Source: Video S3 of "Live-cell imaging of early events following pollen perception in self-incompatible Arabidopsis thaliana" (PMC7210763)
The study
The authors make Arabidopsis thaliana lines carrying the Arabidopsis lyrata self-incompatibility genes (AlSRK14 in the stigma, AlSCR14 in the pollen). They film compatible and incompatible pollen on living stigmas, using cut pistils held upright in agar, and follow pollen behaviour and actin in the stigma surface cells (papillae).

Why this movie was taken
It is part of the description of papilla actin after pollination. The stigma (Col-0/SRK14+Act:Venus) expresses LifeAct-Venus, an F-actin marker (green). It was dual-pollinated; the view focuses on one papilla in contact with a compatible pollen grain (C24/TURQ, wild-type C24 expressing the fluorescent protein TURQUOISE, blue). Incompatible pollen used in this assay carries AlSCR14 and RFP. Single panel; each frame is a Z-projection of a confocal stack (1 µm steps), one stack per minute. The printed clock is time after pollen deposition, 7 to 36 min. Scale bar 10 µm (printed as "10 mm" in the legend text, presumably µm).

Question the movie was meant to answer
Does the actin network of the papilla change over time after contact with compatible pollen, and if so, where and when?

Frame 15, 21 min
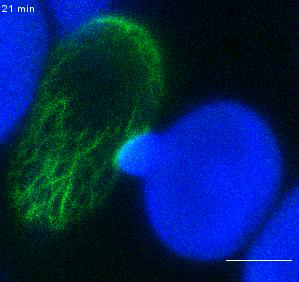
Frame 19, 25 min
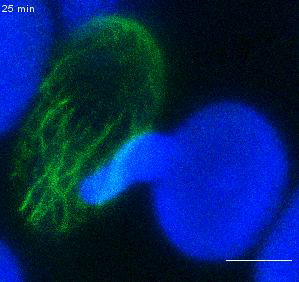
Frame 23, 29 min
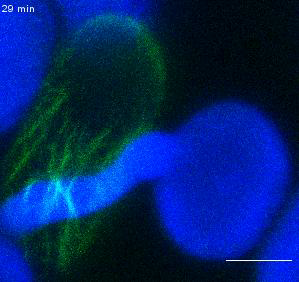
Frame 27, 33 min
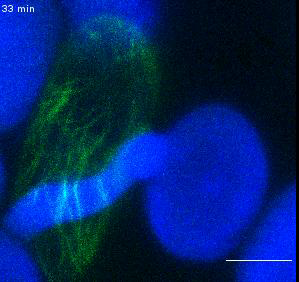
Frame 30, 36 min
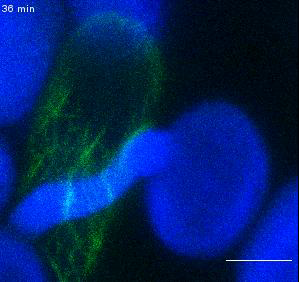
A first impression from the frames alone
A third actin strand strengthens across the tube several minutes after the tip has passed. The tip crosses this segment at about 25 min. A strand there is at most faint at 28-30 min, becomes distinct at 32-33 min, and is one of only two left at 36 min, when strands nearer the tip have gone. Purely passive squeezing of cortex by the arriving tip should raise contrast at once, as it does for the first cables at 26-27 min. A delayed strand suggests ongoing recruitment, bundling or sliding of papilla cables onto tube already in place. A depth shift at 30 min may also have exposed it.

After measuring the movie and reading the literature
Late actin strand over a pollen tube
In one filmed stigma cell, an extra actin cable became visible across a pollen tube about 3 minutes after the tip had passed and sharpened for another 5-6 minutes, but fading haze or a changing imaging depth could account for much of this.

First, what could not be tested: the published movie is a projection, so the depth-summed actin that would decide between new actin and a better view cannot be measured. Everything measured comes from one strand in one papilla.

When a compatible pollen tube enters the wall of a stigma papilla, the papilla's actin brightens beneath the tip. The first reader saw a third strand, on the grain side of two crossing cables, that appears to strengthen minutes after the tip has gone by.

The strand is real in the projection, and it lags. The tip reaches its place at about 25 min. Line contrast there is 5-7 at 25-27 min, no better than featureless tube (2.5-10.6). It steps to 18-27 at 28-31 min, peaks at 43-47 at 33-34 min and falls to 32. The main cables instead go from 23 to 68 to 89 as the tip arrives. Half of the strand's final contrast is thus present 3 min after the tip, earlier than the reader thought.

Whether actin is added is open. Against it: averaged straight across the tube, the strand does not grow after 28 min; flanking haze falls from 110 to 79-87 while the peak is similar at 28 and 34 min. For it: from 29 to 34 min the peak rises by about 24 while the flank hardly moves. Depth is a serious confounder: more papilla base comes into view at 27-29 min, as the strand appears, the view shifts at 29-30 min, and contrast follows a depth proxy (rho 0.75) as well as it follows time (0.78).

The cables also shift toward the grain over the tube, 3.0 µm for a main cable and 1.8 µm for this strand from 30 to 36 min. The papilla outline moves by 5-10 px over the same time, so this may partly be the cell moving or turning.

Among the other movies, one compatible papilla shows a strand about 5 min after the tip, emerging from fading haze (by eye). A second shows strands within 1-2 min and ends. The incompatible close-up has no tube along the papilla and cannot serve as a control for this.

The source paper reports actin along the tube path in 20/24 papillae, scored by eye, and prints only 17-19 min of this movie. It does not describe strands behind the tip in what I read, nor did papers found in six searches, most seen as abstracts only. I judge this a detail of a known response: unmasking most likely (45%, inferred), late bundling 25%, depth or rotation 25%.

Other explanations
1. Late recruitment or bundling of papilla actin over tube in place (about 25%). For: excess area 171 to 357 (28-34 min); contrast 18.5 to 47 (29-34 min) at near-constant flank. Against: width-averaged prominence flat or falling after 28 min; 1 strand in 1 papilla; no depth-summed signal.
2. Sampled depth or papilla rotation only (about 25%). For: the step at 28 min coincides with more papilla base in view; contrast follows apex blue, rho 0.75; the view shifts at 29-30 min. Against: it persists at 36 min when apical strands have gone (a check and sheet); apex texture does not follow it (rho 0.28, p 0.43); the main cables over the same tube do not brighten with it.
3. Immediate squeezing by the tip (about 4%). For: main cables brighten at once. Against: this strand is at noise at 25-27 min.
4. Noise, gain or bleed-through (about 1%): 3-11 times control, grain green flat, no matching strand seen in blue (blue is near saturation there, so this check is weak), sequential channels.

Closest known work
Nearest: PMC7210763 (opened; the source). Same: papilla actin accumulates along the path of a compatible tube and continues during growth. Left as new: only the timing of one strand relative to the tip, and a possible shift of cables over the tube, in 1 papilla.
PMC7462616 (opened, passages only): microtubules, wall mechanics and tube path; cites actin rearrangement; the passages returned contain no actin imaging behind the tip.
PMC7210762 (opened, passages only): commentary on the source; cause of focalization unresolved.
PMC13081707 (opened, passages only): FERONIA/ADF3 control of actin at the contact site; hydration, not tube passage.
PMC2435237 (not opened; abstract opening; cited by the source): touch reorganises actin in epidermal cells.
Iwano 2007: known only through citations.

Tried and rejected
Gain or bleaching change: grain green flat. Repeated frames: none. Bleed-through: no strand seen in blue, weak because blue is near saturation. Depth: apex texture does not follow the strand, but apex blue and the base coming into view do, so depth is not cleared. Straight average across the tube shows no growth after 28 min; the oriented fit does; both reported. Papilla drift as the cause of cable shift: not excluded, since the apex moves 5 px in x and 10 px in y relative to the neck at 30-36 min. Half-maximum width unstable (4-7.5 px), not used. No quantitative kymograph for file s1.

